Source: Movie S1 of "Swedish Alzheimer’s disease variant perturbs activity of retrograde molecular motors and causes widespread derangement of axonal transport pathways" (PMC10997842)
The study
The authors express normal or Alzheimer's-linked APP in cultured human neurons, film the movement of tagged particles along axons, and track their direction, speed, pauses and reversals.

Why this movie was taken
It belongs to a first set (Movies S1-S3) of neurons differentiated from human H9-derived neural stem cells for 38 days, transfected with GFP-linked APP (wild type, Swedish or London variant) and filmed 2 days later in distal neuronal projections. The caption does not name the variant; from the order in the text, S1 is probably wild type. Single panel; one fluorescence channel in what appears to be an intensity colour scale (dark blue low, green-yellow high), presumably APP-GFP. The methods give confocal recording at 2 frames/s for 30 s or 4 frames/s for 60 s; about 240 distinct frames fits the latter. No clock is visible; the white scale bar is unlabelled. Which end faces the cell body is not marked.

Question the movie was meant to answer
How do APP-GFP particles behave along the projection over time, for comparison between APP forms?

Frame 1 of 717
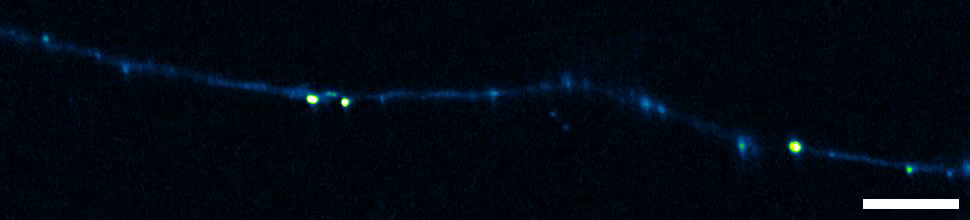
This is a thin distal projection of a human neuron, probably an axon, carrying APP-GFP as membrane cargo. APP is a transmembrane protein made in the cell body, so a distal projection depends on vesicles to deliver it. In other neurons, kinesin-1 carries APP vesicles outward along microtubules and dynein brings endosomal and degradative carriers back; opposing motors on one cargo can produce pauses and reversals. The experiment asks how often APP carriers run, stop or turn, and whether Alzheimer's-linked variants shift that balance; this neuron probably expresses the wild-type form.

At the start, the projection holds APP-GFP in two forms. A faint, nearly continuous signal traces the shaft, as in the close-up stretch without bright particles, and probably combines surface APP with carriers too small or dim to resolve. Discrete puncta stand out against it: a close pair and a third, separate one are far brighter than the rest, with several weaker ones scattered along the shaft. The brightest may be endosomes, lysosomes or clustered vesicles loaded with APP, while the dim ones could be single transport carriers. The shaft fades beside the third bright punctum, perhaps because it leaves the focal plane. One frame cannot show which particles are moving, and without a marked cell body, direction cannot be called outward or inward.

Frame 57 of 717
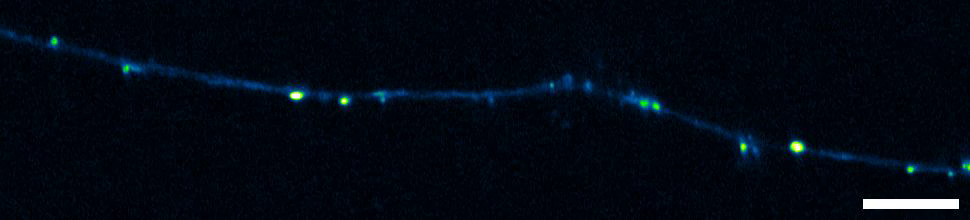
APP carriers on the same stretch of projection behave independently, some running and others parked. The clearest is a dim, elongated carrier between the close bright pair: it edges toward the bend, reverses past its starting point, then runs toward the bend again, passing the second bright punctum and slowing at a weak stationary spot. Its reversal fits opposing motors, probably kinesin-1 and dynein, sharing one cargo. It looks elongated even when moving slowly, so it may be a tubule or a short string of vesicles rather than motion blur alone.

The first member of the bright pair shifts the opposite way, mostly in one early step, then nearly stops. Its partner stays put as the carrier passes, so this compartment is held, perhaps tethered, without blocking the track. The third bright punctum is also stationary.

Beyond the bend, two dim carriers run toward each other, one through the bend and one from the side of the third bright punctum, and converge on a pair of slow puncta. Arriving APP therefore probably adds to that pair's brightening, although spots that receive no visible carrier brighten too, so focus also changes. Which runs are outward remains unknown.

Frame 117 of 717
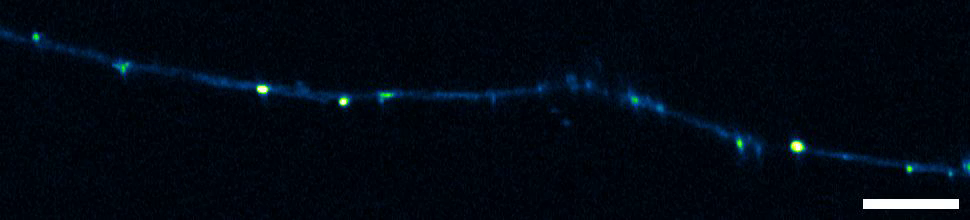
APP carriers are now running both ways along this projection, and two of them reverse. The large bright compartment that had almost stopped was only paused: it moves steadily away from the bend and from its parked partner, then slips back slightly at the end. Its slower, sustained run fits an endosome or lysosome hauled by several motors, though its identity is unmarked.

The elongated carrier leaves the weak stationary spot toward the bend, stalls about midway through the interval, then returns quickly to that spot. A stall followed by a fast return suggests that one motor team let go or was overpowered by the other, rather than drift of the whole projection, because the second and third bright puncta stay put.

A small dim carrier enters at the end farthest from the bend, passes a bright punctum creeping the opposite way, and runs toward the bend without an obvious pause, apparently reaching the next stationary spot. Neighbouring cargoes can thus pass each other, probably on separate microtubule tracks.

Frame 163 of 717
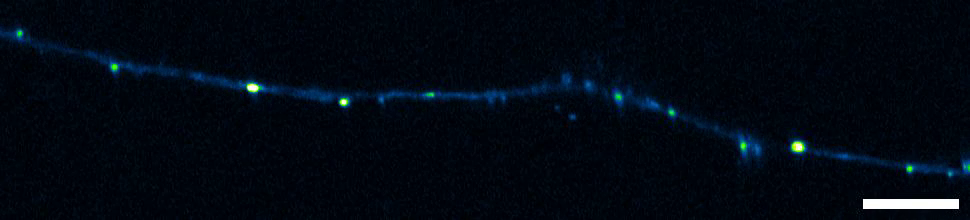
APP carriers continue to move independently, and two slow ones now separate just beyond the bend. One creeps back toward the bend while its neighbour inches away from it, mostly near the end, and a diffuse patch between them also shifts away. Opposite motion on one short stretch rules out simple drift and suggests that each cargo has its own motor balance, probably against crowding or tethers. Their dimming and rebrightening is more likely a focus change than a change in APP load.

The elongated carrier leaves the weak stationary spot again, runs toward the bend, then stalls, so its last return was temporary. The large bright compartment takes one more short step away from the bend and pauses; its parked partner and the third bright punctum hold still.

A small dim carrier emerges from the spot reached by the earlier runner almost at once and at about the same speed, near a third of a scale-bar length per second, so it is probably the same cargo passing through. It is lost near the large compartment, where passing and fusion cannot be distinguished. Nearer the bend, another small carrier runs the opposite way, closing on a second weak stationary spot as the interval ends.

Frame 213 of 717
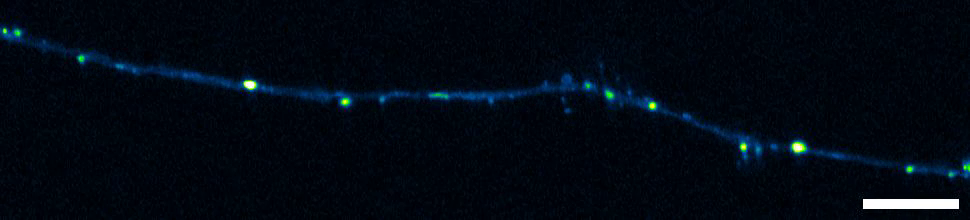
APP carriers keep switching between movement and pausing, and one appears to separate into two. Near the end farthest from the bend, a bright punctum develops a short tail, then runs steadily away from the bend while a dim, elongated remnant detaches and creeps the other way. An APP-containing tubule may have been drawn out and cut from an endosome, each part keeping its own motors. Two overlapping carriers parting would look the same.

The large compartment reverses: it creeps toward the bend, then returns more quickly to about where it began. The elongated carrier barely moves. Instead, the small carrier from the bend side overlaps the second weak stationary spot, emerges beyond it, pauses, then runs on away from the bend and reaches the elongated carrier as the interval closes.

Beyond the bend, the carrier that had inched away goes slightly farther, stops, then moves back toward the bend, so its earlier direction was not fixed. Its parked neighbours, including the third bright punctum, stay put, ruling out drift. A new bright carrier enters at the far end just as the interval closes.

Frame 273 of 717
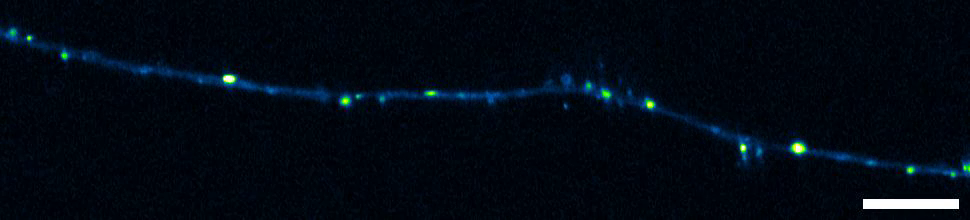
APP carriers now pass parked cargo, and their reversals continue. The dim carrier beside the third bright punctum reaches it from the bend side, overlaps it, then emerges and runs on away from the bend at a fairly steady pace. This large, stationary compartment therefore does not plug the axon, probably because neighbouring microtubules stay open. A brief fusion and budding would look similar.

The carrier that entered at the far end merges in view with a nearly stationary punctum, reappears on its bend side, stalls, then backs up. The large compartment resumes its run away from the bend and gives back a little at the end, its recurring habit, suggesting that opposing motors stay attached. Beneath it, a dim carrier slips toward the bend and another, perhaps the same one turning, soon goes the other way.

The elongated carrier stays in place but changes between compact and stretched, and is often as long as when it ran, so motion blur does not explain its length; a flexible tubule or overlapping vesicles could. A small carrier, probably the one that had just reached it, emerges on its far side and travels away from the bend to the parked partner, so this meeting also looks like passing.

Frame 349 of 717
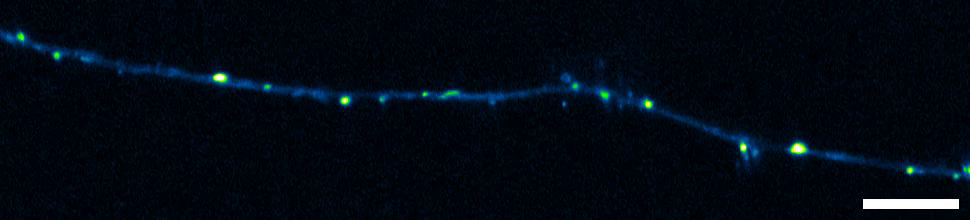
The axon's APP carriers keep reversing, and the large compartment makes its clearest full turn. It runs toward the bend, slows to a stop, then travels back past its starting point at a steady pace. The small retreat noted earlier was thus the start of a real reversal. A gradual stop followed by a sustained return suggests that kinesin and dynein remain on the cargo and alternate in control.

Behind it, the small carrier that drew up to the parked partner overlaps it and probably re-emerges beyond it, running the same way with pauses before it brightens and stops. The elongated carrier stays nearly still, then resolves into a compact spot and a stretched piece nearer the bend, by tubule fission or the parting of overlapping carriers. The stretched piece then runs over another dim spot.

Past the third bright punctum, the carrier that overtook it passes another parked punctum and reaches the far edge without reversing, so parked cargo again leaves the track usable. At the opposite end, the carrier that backed up overlaps the far-end punctum, reappears beyond it and leaves the view, so it too passed rather than stayed.

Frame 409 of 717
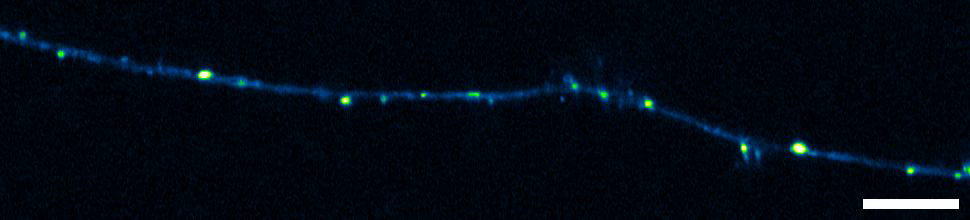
APP carriers keep moving both ways on the same stretch of axon, and the large compartment sustains its run. It travels slowly and steadily away from the bend, without the small retreat that ended its earlier runs. One motor team probably stays dominant for longer, although this does not show that the other has detached.

The small carrier behind it first moves the same way, then stops and dims while the large compartment continues, so the two are not towed together. Ahead of it, a faint spot works haltingly toward the bend with at least one back-step. Two faster carriers emerge beside the puncta farthest from the bend and run toward it, one behind the other and on opposite edges of the shaft, each at about a quarter of a scale-bar length per second. Similar speeds on separate edges fit similar motors on separate microtubule tracks.

The stretched piece moves toward the bend in two steps separated by a near-pause, while the compact spot stays put. Their widening gap confirms independent movement, but not whether they arose by fission. The parked partner and third bright punctum remain fixed.

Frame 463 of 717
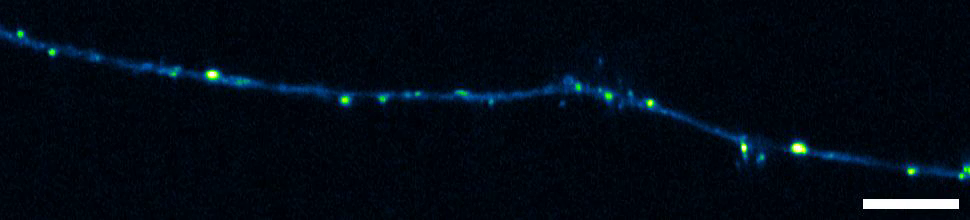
The large APP compartment's sustained run away from the bend has ended in a stall. It holds for about half the interval, takes one quick step back toward the bend, then holds again almost without slipping, so its reversals remain brief shifts in the balance between opposing motors.

The three dim carriers approaching it from the far end, one halting and two fast, also stop, clustering on both sides of the shaft just past a faint spike on its edge. The first fast one catches the halting carrier, and the second draws up on the opposite edge. Stopping together suggests a local obstacle or tether, or that tracks end there, as microtubule ends stall synaptic vesicle precursors in other axons (PMC7873188), but not contact with the large compartment, which is still some distance ahead. More dim carriers follow from the far end.

The stretched piece moves toward the bend, lingers at the second weak stationary spot, then abruptly returns, repeating the earlier stall-and-return behaviour. A punctum near the far end starts away from the bend late on, while the parked partner and third bright punctum remain fixed.

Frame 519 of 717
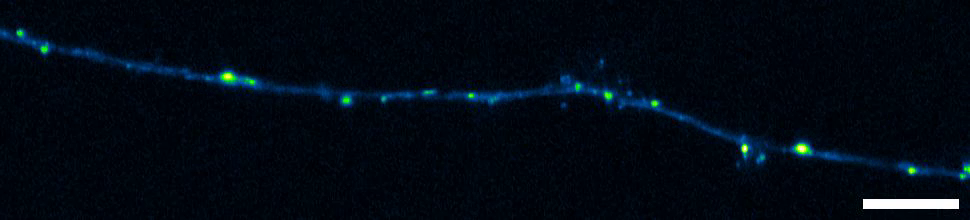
The large APP compartment has changed direction again: it now creeps toward the bend throughout the interval, turning the small back-step that ended its last run into a slow reversal. Opposing motors probably remain engaged, with the previously weaker side now winning. It briefly stretches bend-ward, after which the dim carrier just ahead brightens. A smaller carrier passing it, or a tubule drawn from it, could explain this.

The clustered carriers behind it part: one runs on early as far as the compartment, and a later arrival from the far end passes a lingering one along the other edge of the shaft. The lingering one then drifts the same way and dims. The shared stop was therefore temporary, and because small carriers reach the compartment just before its bend-ward side brightens, passing is the likelier explanation.

The stretched piece returns quickly to the compact spot and overlaps it in a brighter, elongated spot. A carrier then leaves toward the bend and slows to a stop, but now the traveller is compact and the one left behind stretched. They may have exchanged membrane, or simply crossed and changed shape. The parked partner holds still, while a far-end punctum continues slowly away from the bend.

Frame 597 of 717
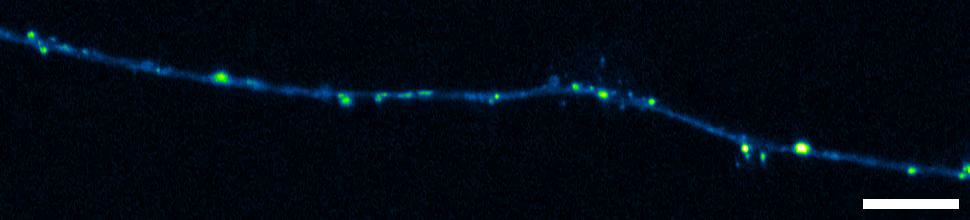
The large APP compartment is still in a back-and-forth between its motors. It holds at first, takes one quick step away from the bend, creeps back almost to where it began, then holds apart from a brief twitch away at the end. Its fast excursion and slower recovery fit a brief loss of grip by the bend-directed motors, with opposing motors still attached.

The dim carrier that brightened ahead of it now resolves into two. One stays close by, while the other runs toward the bend, slows and draws up against the parked partner. This favours a small carrier passing the compartment over a tubule that stays attached, though budding remains possible. Another dim, elongated carrier passes the partner along the opposite side of the shaft and keeps going. Nearer the bend, a third leaves the compact traveller behind and runs right into the bend.

The compact traveller resumes its run, reaches the second weak stationary spot, lingers, then emerges slightly on its bend side. The stretched piece edges the same way, holds, then steps back. At the bend, a faint ring-like body, perhaps a larger endosome or a small swelling outlined by APP, shifts slowly toward the compact traveller. The far-end punctum reverses, closing on its neighbour. The parked partner and third bright punctum stay put.

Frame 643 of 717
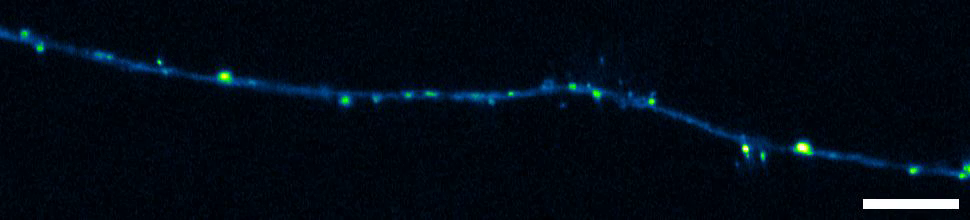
Two APP carriers at the far end of the axon now travel as a pair. The leading one lingers while a dim, elongated carrier catches up, then both run toward the bend with a fairly steady gap between them. They could be vesicles following one track or two swellings of a single tubule; their brightening partway may be overlap or focus rather than added APP. Meanwhile another dim carrier appears beyond the far-end puncta and runs out of view the opposite way, so traffic there remains two-way.

The large compartment recovers from its brief twitch at once, then stays almost still, creeping slightly toward the bend before giving that back in one small step. Past the third bright punctum, a dim carrier comes from the far edge's side and runs up to it, opposite in direction to the carrier that overtook it earlier.

A small carrier emerges on the bend side of the parked partner and reaches the next spot, probably the one that drew up earlier; it was only paused there. The compact traveller clears the second weak stationary spot, then stops short of the bend. The far-end punctum steps away from its neighbour again. The parked partner and third bright punctum stay fixed.

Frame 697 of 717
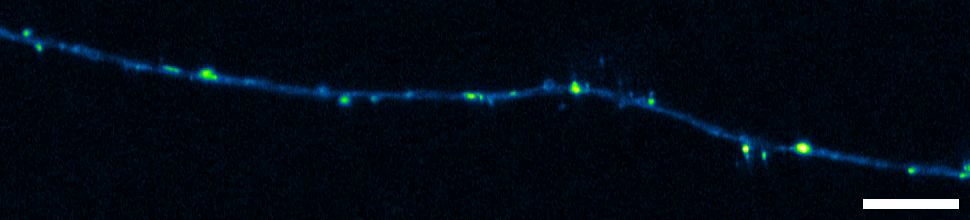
The large APP compartment and a small carrier trade places by moving in opposite directions. The small carrier, on one edge of the shaft, creeps at first beside the faint side spike, then runs toward the bend. As it arrives, the compartment, nearly still until then, steps quickly away from the bend, and a small bulge appears on its bend-facing side. This is probably the carrier squeezing past, though brief fusion or tethering is possible, and one coincidence does not show that contact triggered the step.

The pair following it separates: one member lingers, then advances late, while a diffuse, elongated carrier runs ahead toward the bend and sharpens. Two vesicles, or a tubule that divides, now fit better than two swellings of one intact tubule.

At the third bright punctum, a dim carrier emerges on the bend side, probably the one that had just reached it, so carriers pass this compartment in both directions. Beyond the parked partner, a stretched carrier runs toward the bend, slowing as it nears the second weak stationary spot; the small carrier from the partner catches it, and a compact spot appears at its leading end. At the bend, a slow punctum creeps back until it overlaps its neighbour. The parked partner and third bright punctum stay fixed.

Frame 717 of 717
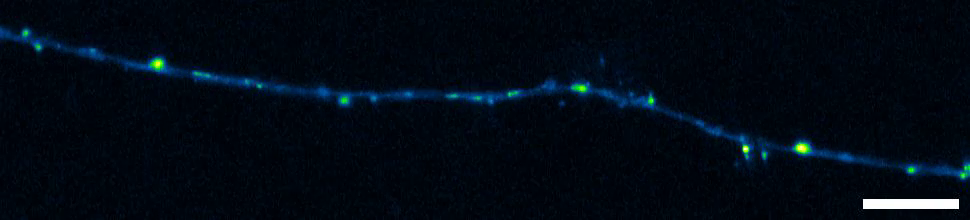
The large APP compartment ends the movie on its fastest run, away from the bend, while two other carriers pass it going the opposite way. It covers about half a scale-bar length in under two seconds, roughly three times the speed of its earlier runs and close to that of the small carriers. A slow cargo that suddenly speeds up has probably shed a tether or opposing motors, rather than being too large to move fast. The small carrier that bulged from its bend-facing side separates and travels on, so the earlier squeeze past is now the better reading. The elongated carrier then meets the compartment, overlaps it, and emerges on the bend side at much the same length. Passing on a separate track therefore fits better than fusion, although brief membrane contact cannot be excluded. The compartment's net progress continues through both encounters, so neither carrier tows or blocks it.

Near the second weak stationary spot, the compact spot leaves the stretched carrier and runs to the traveller near the bend. A stretched part then moves away from the bend, leaving another compact spot behind. Tubule fission or overlapping carriers parting remain possible. The parked partner and third bright punctum hold still to the end, so bidirectional APP traffic coexists with anchored cargo; inward and outward remain unassigned.

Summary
APP is a membrane protein, so this thin projection of a human neuron carries it in vesicles and endosome-like compartments, probably moved by kinesin and dynein along microtubules. Times assume 60 s of recording over 717 frames.

From the start, dim carriers ran, stalled and turned, the first reversing within about 5 s (frame 57). The largest mobile compartment left its parked partner and moved away from the bend by about 14 s (frame 163). It turned fully around 23–29 s (frames 273–349) and ran on until about 36 s. It then stepped back and crept toward the bend until about 43 s (frame 519), made one short excursion, and stayed almost still from about 48 to 57 s. It finished with its fastest run away from the bend (frames 689–717), about 0.3 scale-bar lengths per second. Its net shift was about 1.6 scale-bar lengths.

Smaller carriers, the fastest at about a third of a scale-bar length per second, passed it and each other in both directions, while its parked partner and the third bright punctum stayed essentially fixed. Opposing motors probably share each cargo, and local anchoring holds some compartments still. Purified dynein and kinesin-3 on vesicles are enough to give runs, pauses and reversals (PMC10662051).

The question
The movie answers this partly. APP-GFP particles behave as a mixed population: some stay parked, some run smoothly, and others pause and reverse. Reversal is clearest in the elongated carrier (frames 1–117) and the large compartment (frames 273–349 and 463–597). Passing is clearest at the third bright punctum, away from the bend in frames 213–349 and toward it in 621–679, and at the large compartment (689–717). Fixed puncta rule out drift of the whole projection as the cause.

Outward and inward transport cannot be assigned without a marked cell body, and the unlabelled bar prevents speeds in micrometres. Crossings and focus changes make some identities uncertain. One projection, probably wild type, cannot show how APP forms differ. The other two movies of the set look very different, S2 almost entirely stationary and S3 crowded and moving both ways, but one projection each cannot separate variant from cell-to-cell variation.

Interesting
1. Parked compartments do not block traffic. The parked partner sits toward one side of the shaft, and carriers pass it and the third bright punctum. These may be endosomes or lysosomes tethered in small swellings or beside branches. I am confident of the passing, not the identity. LAMP1, Rab7 and microtubule markers, plus actin or tether disruption, would test this.

2. Elongated carriers seem to stretch, shorten and divide (213, 273–349, 693–717). Tubule fission could separate APP into differently directed carriers. Stretching could also mark a tug-of-war, since vesicles carrying opposing motors elongate before reversing in a reconstituted system (PMC10662051). Confidence is low to moderate, because overlapping vesicles look alike; blur is not the whole cause, as one carrier stays long while parked. Super-resolution live imaging with a membrane dye, or photoactivating one carrier, could decide.

3. Fine APP-positive spots lie outside the shaft near the bend and beside the third bright punctum. Some are visible from the start; others brighten severalfold later, mostly because focus improves, as the nearby shaft brightens too. They may mark filopodia or small branches receiving APP. A faint spike on the shaft lies where several carriers pause (425–505, 621–670), which suggests that branch points may hold cargo. A ring-like body at the bend shifts by about a fifth of a scale-bar length (500–620) and may be a large endosome or a swelling. Confidence is low. Membrane and actin labels in a z-stack, with photobleaching recovery, would show whether these structures connect to the axon and exchange APP.

